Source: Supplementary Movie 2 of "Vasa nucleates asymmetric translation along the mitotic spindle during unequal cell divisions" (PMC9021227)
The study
The authors work with live embryos of the sea urchin Strongylocentrotus purpuratus and test what Vasa, an RNA helicase, does during the early cell divisions, some of which are symmetric and some asymmetric.

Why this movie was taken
It is part of the basic description of Vasa in normal embryos and focuses on the asymmetric divisions between the 8- and 16-cell stages, which make large cells (macromeres) and small cells (micromeres, at the bottom of the view). Fertilized eggs were injected with RNA for Vasa-GFP (green, shows Vasa protein) and mCherry-EMTB (magenta, marks microtubules). Confocal z-stacks were taken every 1 min at 16 °C. A title card comes first, then 2D projections over time, then a rotating 3D reconstruction in a white box outline, included to check imaging depth; rotation there is not embryo movement. No printed clock or scale bar is known for the movie.

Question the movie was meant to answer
Where is Vasa protein, relative to the microtubules and among the cells, as these divisions proceed?

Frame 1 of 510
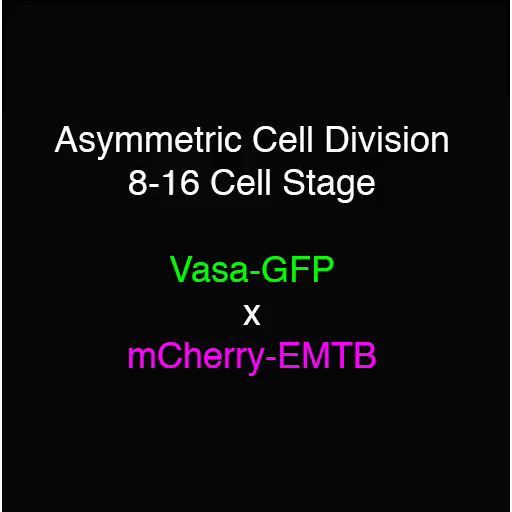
The sea urchin embryo at the 8-cell stage has four animal and four vegetal blastomeres, and its fourth cleavage treats the two tiers differently. From other work, the animal cells divide equally into mesomeres, while in each vegetal cell the nucleus and spindle move toward the vegetal cortex. There, cortical polarity factors such as AGS are thought to hold one spindle pole, so the furrow cuts off a small micromere from a large macromere. Micromeres act as a signalling centre that induces endomesoderm, and their next unequal division yields the small micromeres that contribute to the germ line.

Vasa is a DEAD-box RNA helicase best known from germ cells, where it helps regulate translation. In sea urchin embryos it has also been reported on mitotic spindles and enriched in the micromere lineage. Here Vasa-GFP reports where the tagged protein sits, and mCherry-EMTB, a microtubule-binding domain, outlines spindles and asters, so the movie can test whether Vasa follows the mitotic apparatus and whether the daughters inherit it unequally. Because Vasa-GFP is made from injected RNA, its level need not match that of endogenous Vasa.

No embryo is visible yet: this frame only names the division and the two reporters, so cell-cycle state and Vasa distribution remain unknown.

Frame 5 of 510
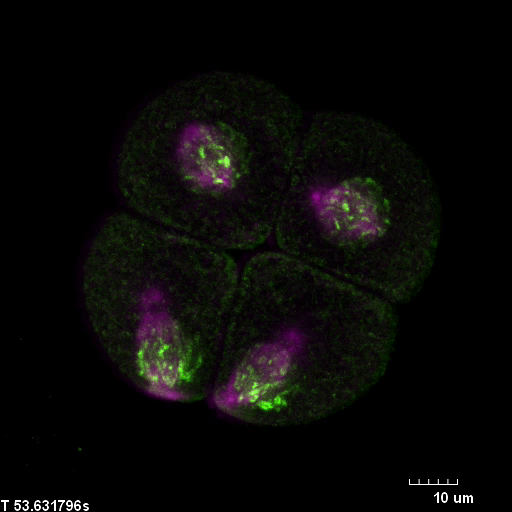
The embryo is now in mitosis at the 8-cell stage, and its two tiers have already set up different divisions. Each vegetal blastomere in view has one spindle pole pressed against the vegetal cortex, where the EMTB signal is flattened or drawn into a wedge, while the other pole lies deep in the cytoplasm. The two animal blastomeres keep their spindles nearer the cell centre, as expected for equal division.

Vasa-GFP is concentrated on all four spindles in small patches and short strands, with little in the cytoplasm. It largely avoids the poles, where EMTB is strongest. In the vegetal cells it is already biased toward the future micromere side and forms bright clusters beside the spindle, so the bias precedes any furrow. Vasa probably binds spindle-associated material, perhaps RNPs or membranes, rather than microtubules uniformly.

No furrow or pole separation is visible over the first 51 s; the clearer cell borders probably reflect a change in the optical section. The exact mitotic phase is uncertain without a DNA marker.

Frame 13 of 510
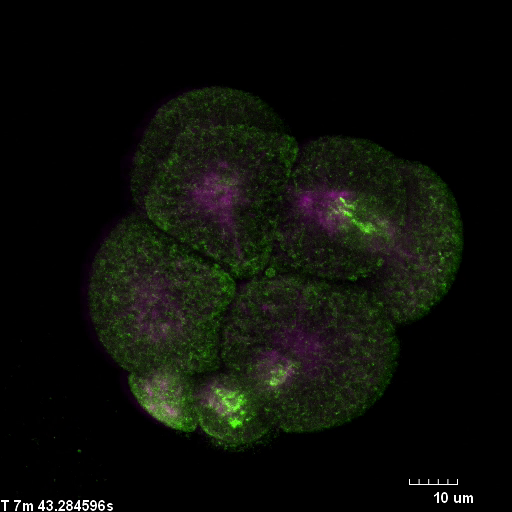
The embryo has gone through anaphase and cytokinesis, and the spindle's vegetal offset has become an unequal cell division. The left vegetal blastomere furrows first, at about 3.5 to 4 min, and its neighbour by about 7 min, each cutting off a small micromere. The left animal cell has cleaved into overlapping daughters, while the right one is still furrowing, with Vasa strands lying between its poles.

As the spindles elongated, Vasa-GFP changed from patches to strands along the spindle axis, then separated unequally. Roughly four-fifths of the clustered Vasa in the right vegetal cell entered the micromere, including the bright cluster beside the spindle; its macromere kept only a small patch. Inheritance of already biased material explains this better than new synthesis, given the speed.

Vasa is not held there firmly: the older micromere's clusters have already become diffuse, while the younger one's persist. Granular cytoplasmic signal also rises in all cells, but most of the rise comes within the first 2 to 3 min, even in cells still several minutes from cleavage. Release from spindles at mitotic exit therefore cannot explain it all; optical section or display changes probably contribute.

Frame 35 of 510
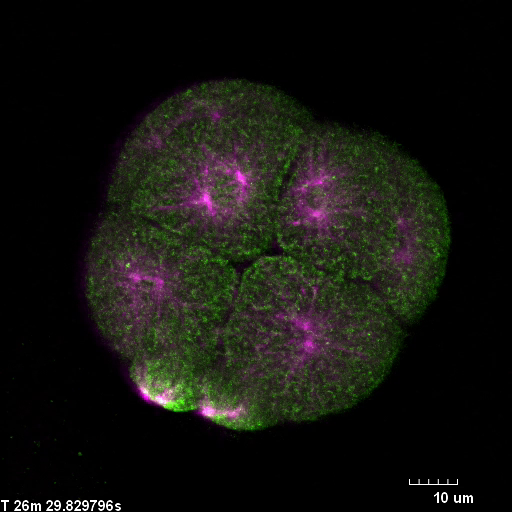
The embryo has passed through interphase at the 16-cell stage and is now preparing for fifth cleavage. Vasa's spindle strands and clusters, including those in the younger micromere, are gone by about 11 min, leaving a granular cytoplasmic signal. The large interphase asters recruit no comparable Vasa, so its spindle association probably depends on mitotic state rather than on microtubules alone. Vasa-GFP remains about twice as high in the micromeres as in the macromeres, most clearly in the older one, so enrichment outlasts the spindle; reduced degradation or local translation could help maintain it.

From about 19 min, single aster centres resolve into pairs. The left front mesomere leads, its two asters now flanking a clear, probably nuclear, region, while macromere pairs remain close. The micromeres instead concentrate EMTB against their outer vegetal cortex, the older one by 11 min and the younger several minutes later. This suggests that cortical polarity is positioning their centrosomes for another unequal division. Neighbouring blastomeres have also flattened together, as expected between cleavages.

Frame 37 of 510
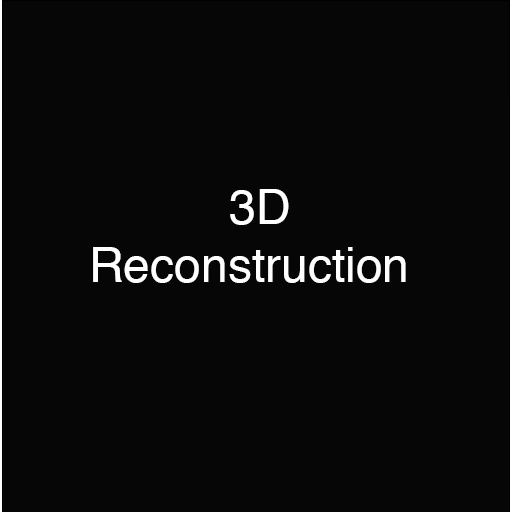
The 16-cell embryo barely advances before this time series stops at about 27 min, still short of fifth cleavage. The two front mesomeres now each hold an aster pair on opposite sides of a clear region, and in the left one EMTB curves along that region's edge. Microtubules there are probably skirting a still-intact nucleus, so these cells look to be in late interphase or prophase. The macromere pairs remain close together, and the micromeres keep their EMTB against the vegetal cortex.

Vasa-GFP stays granular and does not gather between the separated asters. Centrosome separation alone therefore does not bring it back, and recruitment may need a later step, such as nuclear envelope breakdown or higher Cdk1 activity. This series ends too early to show whether Vasa reloads onto the next spindles.

Vasa also remains about twice as high in the micromeres as in the macromeres, most clearly in the older one. The title card shows no cells, and this projection alone cannot exclude imaging depth as part of that difference.

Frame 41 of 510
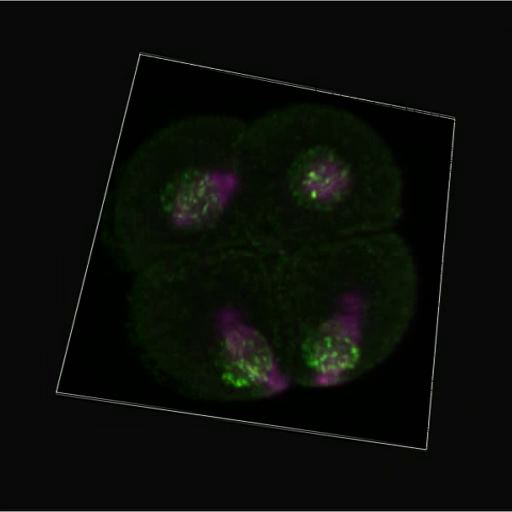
The reconstruction returns to the 8-cell embryo in mitosis, before any micromere has formed, so the cells have not reversed or re-entered division. Each vegetal spindle still runs from deep cytoplasm to the vegetal cortex, and no furrow is visible.

Vasa-GFP is already unequal along these spindles. Its patches crowd the half facing the future micromere and spread beside it, while the deep half is mostly EMTB. In the right animal cell, whose spindle is probably seen nearly end-on, Vasa forms a rounded cloud of patches reaching beyond the strongest EMTB. Vasa therefore seems to occupy a zone in and around the spindle, consistent with RNPs or membranes gathered there rather than a uniform microtubule coat. In other work, Vasa likewise accumulated in the vegetal-most side of the spindle and its surrounding cytoplasm before cleavage [PMC6706577].

The view is still nearly face-on, so imaging depth cannot yet be excluded as a contributor to the bias.

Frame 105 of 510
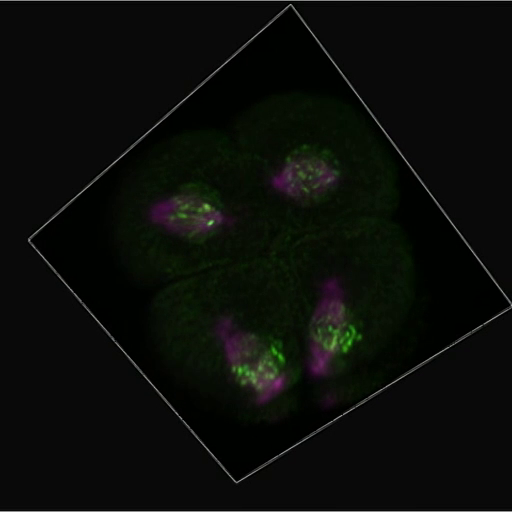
The embryo is still at the same moment of mitosis; only the viewpoint changes, and it confirms that the vegetal cells load their spindles unequally before dividing. Edge-on, the two vegetal spindles overlap, yet Vasa still forms a band across their vegetal half, just inside the flattened EMTB at the cortex, while the deep half stays mostly EMTB. The bias persists from the far side, and animal and vegetal spindles lie at broadly similar depths, so signal loss with depth is an unlikely cause.

The animal cell whose spindle looked round proves to have a bipolar spindle, supporting the end-on reading. Vasa strands run along its middle, with a fainter halo outside the microtubules. In vegetal cells, bright patches also flank the spindle. Vasa thus probably marks RNPs or membranes around the spindle as well as within it, and cortical polarity may bias that material vegetally.

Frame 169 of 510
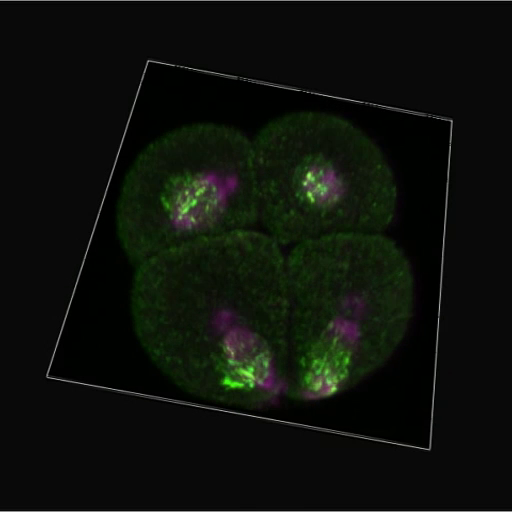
The right vegetal cell enters anaphase ahead of its neighbour, so the embryo moves on while the view turns. Its spindle lengthens, the EMTB at its deep end separates into two masses, and its Vasa patches stretch into axial strands, while the left vegetal spindle stays short and metaphase-like. No furrow has formed yet.

Both spindles carry more Vasa in their vegetal half, even though the edge-on view puts them at different depths, so the deep half's relative lack of Vasa is probably real and it persists into early anaphase. Depth matters more for the cytoplasm: its granular Vasa signal is clear on the near face and fades across the embryo, so cytoplasmic levels cannot be compared from cell to cell.

The left vegetal cell also keeps a dense Vasa cluster on the outer flank of its spindle, while the vegetal pole itself is mostly EMTB. Vasa therefore does not simply collect at the cortical centrosome; it probably sits on RNPs or membranes gathered around that half-spindle. The animal cells' Vasa fills the spindle middle and its margins without a comparable vegetal bias. Strands look stretched edge-on, partly from poorer axial resolution.

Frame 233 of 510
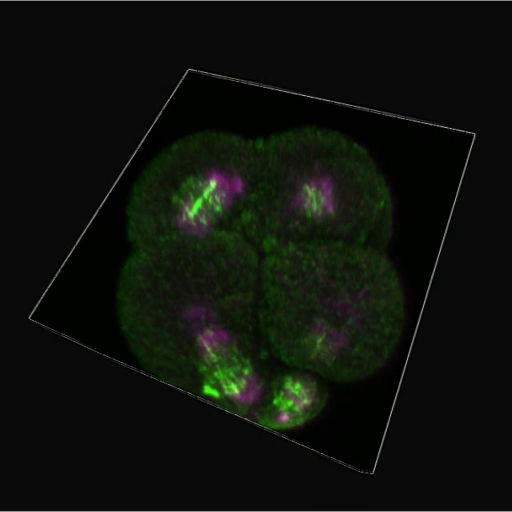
The right vegetal cell, which entered anaphase first, now divides: it furrows close to its vegetal cortex and cuts off a micromere packed with Vasa patches among its EMTB. Vasa strands first span the cleavage site, then only a short strand and faint EMTB remain in the macromere, consistent with the pre-existing bias being partitioned by the off-centre furrow.

Its neighbour lags: its spindle has lengthened and Vasa runs in axial strands, still heaviest vegetally, with the bright flanking cluster retained but no furrow. The left animal cell gathers Vasa into a rod between its poles, probably as anaphase microtubules reorganize associated RNPs or membranes. In the right animal cell spindle Vasa fades while EMTB stays, so release there is already under way. This order and the flanking cluster match the earlier projection if the embryo is viewed from its opposite face, swapping left and right.

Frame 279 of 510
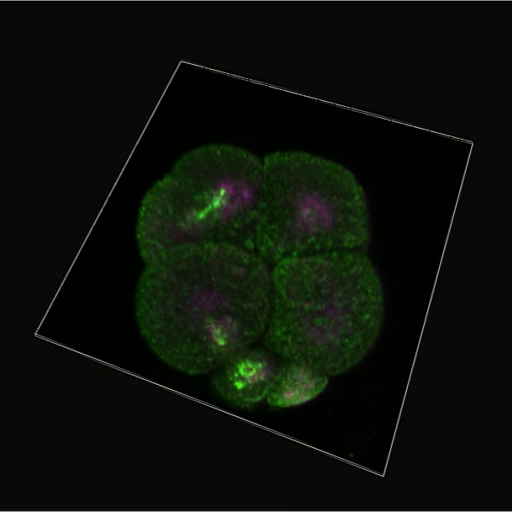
The second vegetal blastomere now completes its unequal division, and the older micromere releases its Vasa while the younger one still holds it. In the left vegetal cell the spindle elongates, its Vasa splits, and the furrow closes between a large vegetal share and a small macromere patch. The bright flanking cluster also enters the micromere, showing directly that material gathered before cleavage is inherited.

Vasa in this new micromere then rearranges from strands into a ring of patches around a dimmer centre, perhaps surrounding the reforming nucleus or decondensing chromosomes. In the older micromere beside it, which comes from the other vegetal cell, patches dissolve into a diffuse signal that stays brighter than in the macromeres. Each cell thus seems to release Vasa on its own mitotic-exit schedule, probably as Cdk1 activity falls.

The left animal cell notches at its spindle's equator, with the Vasa rod spanning the future cleavage plane rather than favouring one daughter. The right animal cell and right macromere lose most spindle Vasa while EMTB remains, again separating Vasa binding from microtubule presence.

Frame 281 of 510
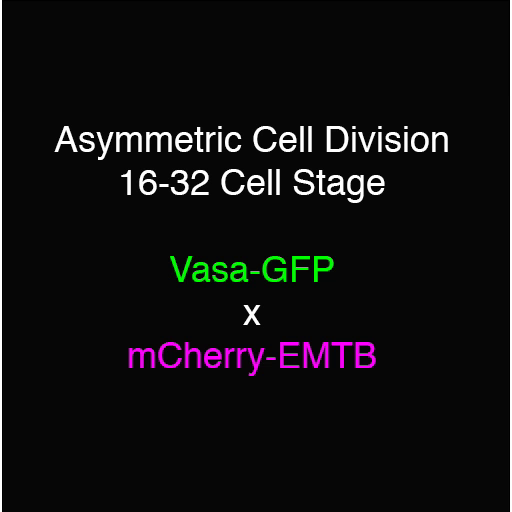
The embryo carries fourth cleavage a little further before this segment ends. The left animal cell's equatorial notch deepens into two lobes of similar size, while its Vasa rod breaks down: a patch remains beside the EMTB of one daughter, with only a faint strand toward the other. The view has tilted, so this is weak evidence of unequal inheritance in an otherwise equal division. Vasa's ring in the younger micromere dims, and the older one shows EMTB close to its outer cortex, probably an early sign of the cortical centrosome positioning seen later in the projection.

The title now announces the 16-32 cell stage, with no cells in view, so the next cycle can test whether Vasa returns to spindles. From other work, micromeres divide unequally again, usually after the larger cells, into large and small micromeres. If mitotic state controls recruitment, Vasa should reload in each cell as it enters mitosis.

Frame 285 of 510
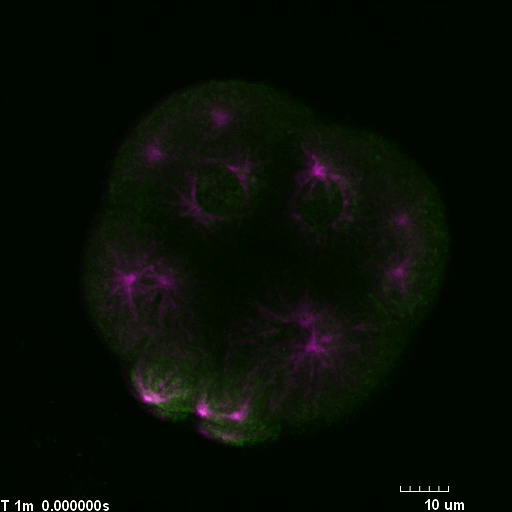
The 16-cell embryo is preparing its next mitosis, and its cell types are already arranging their centrosomes differently. This is almost certainly the embryo of the first series shortly after that series ended: the outline, the orientation and the asters of each cell fall in the same places. In the two central mesomeres, EMTB curves around round, probably nuclear regions; the left one has asters on opposite sides, and its microtubule outline sharpens within a minute. This suggests late interphase or prophase, with the envelope probably still intact. Macromere asters remain closer together, so they may lag. The micromeres instead hold compact EMTB foci near the cortex, one with two foci joined by a thin band, consistent with cortical centrosome anchoring before another unequal division. Just vegetal to it lies a further cell with its own cortical EMTB, probably another micromere of the quartet.

Vasa-GFP is highest in the micromere cluster, diffuse and granular rather than concentrated on the asters. Faint granular Vasa also lies within the mesomeres' round regions, so Vasa may enter or gather at nuclei before spindle assembly, although overlapping cytoplasm in the projection could produce this. No spindle has formed, so reloading is still untested.

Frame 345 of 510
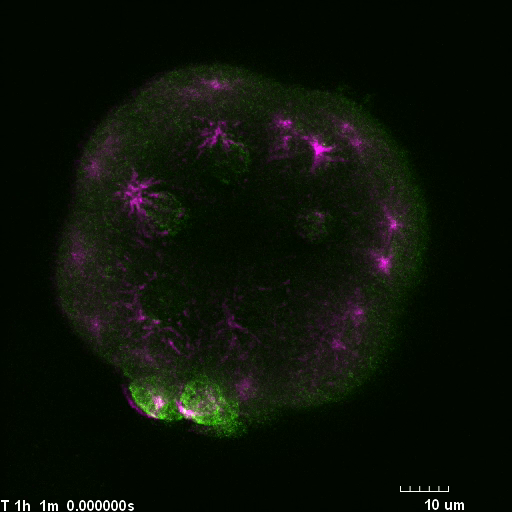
Vasa reloads at the next mitosis, and each cell recruits and releases it on its own schedule. The left central mesomere loads from about 6 min, the left macromere from 9 to 10 min, and the right mesomere and right macromere from about 11 min. Macromere poles are strong for minutes before any Vasa arrives, so recruitment follows pole formation, probably after nuclear envelope breakdown. The central mesomeres lose it by about 24 and 29 min.

The large cells then divide. Animal cells notch at 35 to 37 min; the left macromere loses its Vasa between 35 and 38 min; the right macromere cleaves at about 43 to 45 min, with its axial strands spanning the cleavage plane and no one-sided bias like that of fourth cleavage.

The micromeres run later and load far more: the right one from about 19 min, reaching a dense off-centre mass, and its neighbour only from about 32 min. A separate bright patch vegetal to the right micromere from about 36 min lies in a cell that already had its own EMTB foci, so it probably marks another micromere rather than a new small daughter. All disperse to granular Vasa by about 55 min, still the embryo's highest; overlap hides whether they divide unequally.

By 61 min new asters fill most cells, and faint Vasa granules mark round, probably nuclear regions in mesomere descendants.

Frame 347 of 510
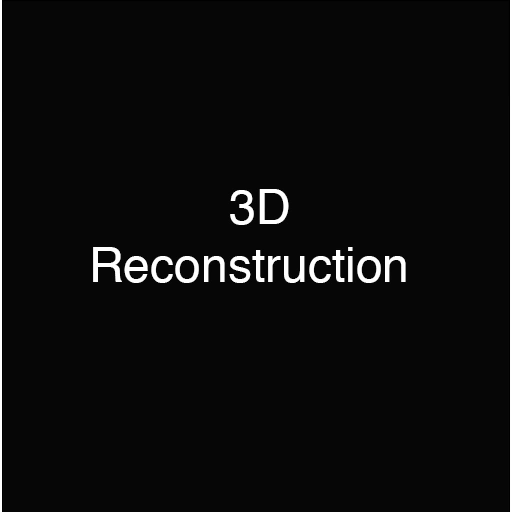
The embryo does not change here: this title only separates the time series from its reconstruction. At 61 min the cells were back in interphase after the mitosis that reloaded Vasa, with asters beside round, probably nuclear regions in the mesomere descendants and granular Vasa still highest in the micromere lineage.

The coming views can test two points the projection left open. One is whether Vasa enrichment in the micromeres persists from other angles, because these cells lie at the embryo's edge and overlap one another. The other is whether they divide unequally, with Vasa favouring one daughter. The cortical EMTB in these cells is compatible with an anchored centrosome, but does not by itself show an unequal cleavage. If the reconstruction again advances through time, it may also show whether Vasa loads on macromere spindles without a one-sided bias.

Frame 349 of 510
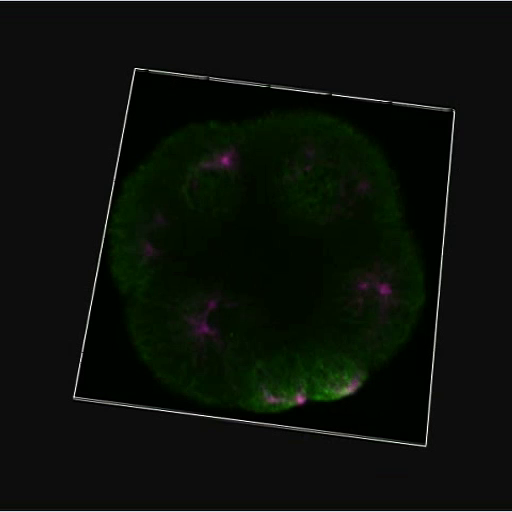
The reconstruction returns to the 16-cell embryo before its next mitosis, so no cells have reversed their division. Asters are present but no spindle is recognizable. The left macromere holds two nearby asters joined by microtubules that curve along a dark, possibly nuclear region, while one micromere keeps two compact EMTB foci at its outer cortex. Its neighbour's EMTB also lies against the cortex, consistent with centrosomes already being anchored there.

Vasa-GFP is highest in these micromeres and spreads as granules through their cytoplasm, with some overlap with cortical EMTB in the right one. Macromere and mesomere cytoplasm at the embryo's edge stays much dimmer, so an edge position alone does not explain the enrichment; this nearly face-on view cannot yet exclude depth. The macromere asters attract no comparable Vasa, again arguing against simple microtubule binding. Faint Vasa granules still mark the mesomeres' round regions, which supports a weak nuclear or perinuclear pool without separating the two.

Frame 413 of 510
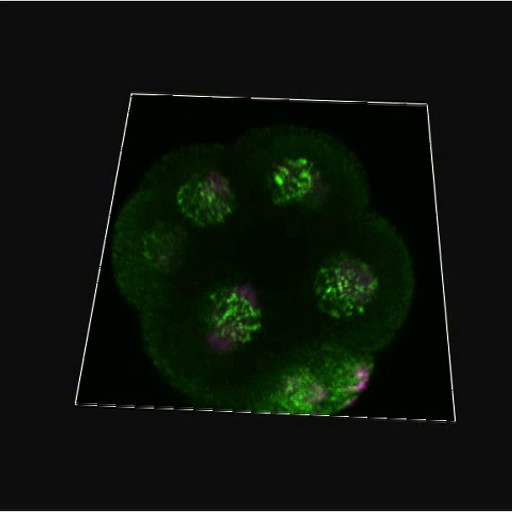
The large cells of the 16-cell embryo enter mitosis and reload Vasa, while the micromeres lag. Macromere poles first strengthen in EMTB with almost no Vasa; the right mesomere then loads, while the right macromere shows only a small ring of specks beside one pole. Soon both macromeres and both central mesomeres fill with patches that lengthen into short strands. This order supports a mitotic trigger, and the early ring may mark material around a dismantling nuclear envelope. Blastomere outlines also become more lobed, consistent with mitotic rounding.

Macromere Vasa spreads around and between the poles without the one-sided bias of fourth cleavage, so loading alone does not create asymmetry.

The micromeres stay brightest in edge-on views from opposite sides, making depth an unlikely cause. Their EMTB foci remain largely cortical; in the left one, Vasa granules begin to gather near the foci as these become less distinct, probably the start of its later mitotic loading. Neither has visibly divided, so unequal inheritance remains untested.

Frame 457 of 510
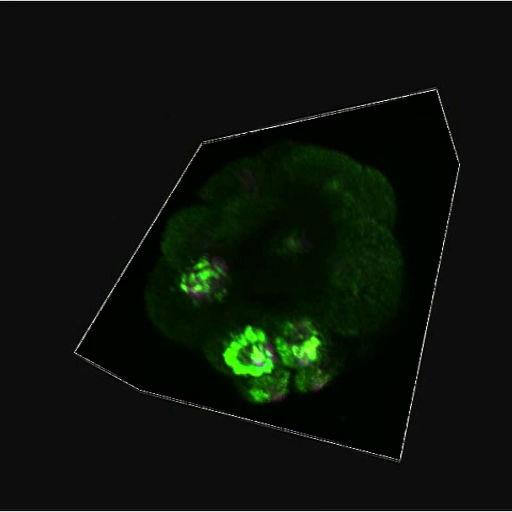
The micromeres now enter mitosis in sequence and load Vasa more heavily than any other cell, while the mesomeres finish and divide. In the leading micromere, granules gather into patches and then a dense, one-sided mass beside the EMTB, which finally appears as a ring partly enclosing microtubules. This is probably a thick shell around a spindle seen nearly end-on. Its neighbour keeps cortical EMTB foci and diffuse Vasa until late, then loads too. This lag between adjacent Vasa-rich cells shows that high Vasa content alone does not trigger recruitment, so each cell's mitotic timing probably does.

Mesomere Vasa fades early, and new clefts then divide the animal outline into more, smaller lobes as these cells cleave. The macromeres hold Vasa longer, merging specks into thicker strands between their poles, before the right one dims to a small inner patch.

Two more Vasa-containing cells appear at the vegetal pole as the view turns. They are probably the rest of the micromere quartet rather than new daughters: one was already separate without a visible furrow and carries its own EMTB, with Vasa gathered at one end. Unequal inheritance is still unproven.

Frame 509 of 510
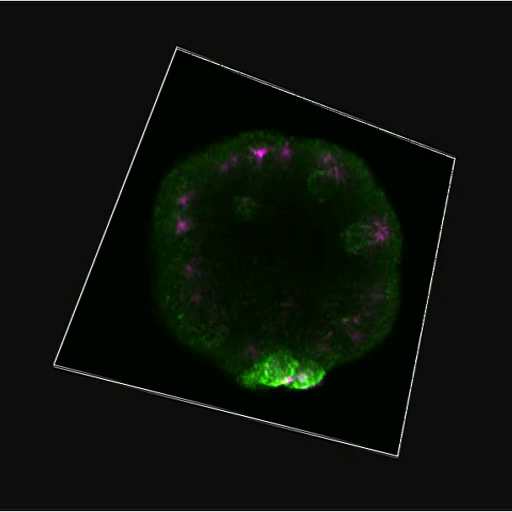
The 16-cell embryo's mitotic wave ends in the vegetal cells, which divide or release Vasa and return to interphase. In the last macromere, Vasa forms parallel axial strands that stretch into a narrow bridge between two daughters as the outer one rounds up, then shrinks to a patch in the inner daughter and vanishes. The micromeres let go later: their dense masses give way to granular Vasa that remains the embryo's highest.

During release, the left micromere becomes a large, diffuse body, and a compact, bright lobe appears vegetal to it; its neighbour keeps a bright vegetal crescent. The lobe lies where a rear micromere with a bright Vasa end was seen just before, and comes and goes as the view tilts, so it is probably that cell rather than a small micromere pinching off. The crescent is compatible with Vasa collecting toward a future small micromere, but no furrow is resolved, so unequal inheritance at this division is not shown. EMTB then gathers between the two Vasa-rich cells.

Elsewhere, blastomeres flatten together and asters strengthen, many in pairs, as centrosomes prepare for another division. Faint Vasa granules fill round regions beside some asters, strengthening the case for a weak nuclear or perinuclear pool. Vasa therefore cycles on and off spindles with mitosis, while its micromere enrichment persists.

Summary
The vegetal blastomeres of the 8-cell embryo bias both their spindles and Vasa before cleaving. At the start, one spindle pole sits at the vegetal cortex and the vegetal half-spindle holds about 2.5 times more Vasa-GFP than the deep half. The off-centre furrows, at about 3.5-4 and 7 min, pass most spindle Vasa to the micromeres (roughly four-fifths in the cell measured), while the macromeres keep small remnants. Each cell then releases Vasa as it leaves mitosis. Spindle-type strands are gone by about 11 min, though micromeres stay about twofold enriched. Asters pair from about 19 min without recruiting Vasa, and the series ends at about 27 min.

The second series almost certainly continues with the same embryo. By its own clock, mesomere spindles load Vasa from 6-11 min and macromere spindles from 9-11 min, now without vegetal bias. The large cells then cleave, the last visible macromere at about 43-45 min. Micromeres load later and most heavily, from about 19 and 32 min. By 61 min new asters have formed and Vasa is granular again, highest in the micromere lineage. Vasa thus probably follows mitotic state, while cortical polarity probably biases it at fourth cleavage; in other work, loss of the cortical factor AGS made Vasa symmetric on these spindles [PMC6706577].

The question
The movie answers this clearly for fourth cleavage. Vasa lies in patches and strands in and around mitotic spindles, mostly away from the poles, and not on interphase asters. Vegetal cells bias it toward the future micromere before furrowing (frames 5, 41-169), then divide it unequally (frames 13, 233-279). At frame 279 the younger micromere holds a Vasa ring while its macromere keeps a small patch. Micromere enrichment persists at frames 413 and 509; opposite edge-on views (frames 358 and 368) make depth an unlikely cause. The micromeres' own division is not answered: no furrow is resolved, and the bright vegetal lobe seen there is probably a rear micromere. Vasa's molecular partner and function are not tested.

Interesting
1. Neighbouring micromeres, both rich in Vasa, load it about 13 min apart (frames 303-316, again at 413-457), and asters alone do not recruit it. A cell-autonomous mitotic switch, perhaps Cdk1, could control binding. Reloading is clear; the switch is a guess. Imaging Vasa with a nuclear-envelope marker and a Cdk1 sensor, then inhibiting Cdk1 acutely, would test it.

2. Vasa forms a ring in the younger micromere at mitotic exit (frame 279), and faint granules later fill round regions beside asters in mesomere descendants (frame 509). This could mean association with the reforming nucleus and a weak interphase nuclear or perinuclear pool. Its partner TDRD7 is perinuclear in S-phase in these embryos [PMC12925329]. I am moderately sure of the pattern but not of its location, which DNA and lamin labels with single optical sections would resolve.

3. A dense Vasa cluster beside a vegetal spindle enters the micromere (frames 169-279), perhaps carrying RNPs or membranes. Inheritance is well supported; its contents are unknown. Since AGS is already known to be needed for Vasa's spindle bias, the open test is cargo and route: photoconvert this cluster alone, label ER, RNA and TDRD7, and ask whether it still forms without AGS.

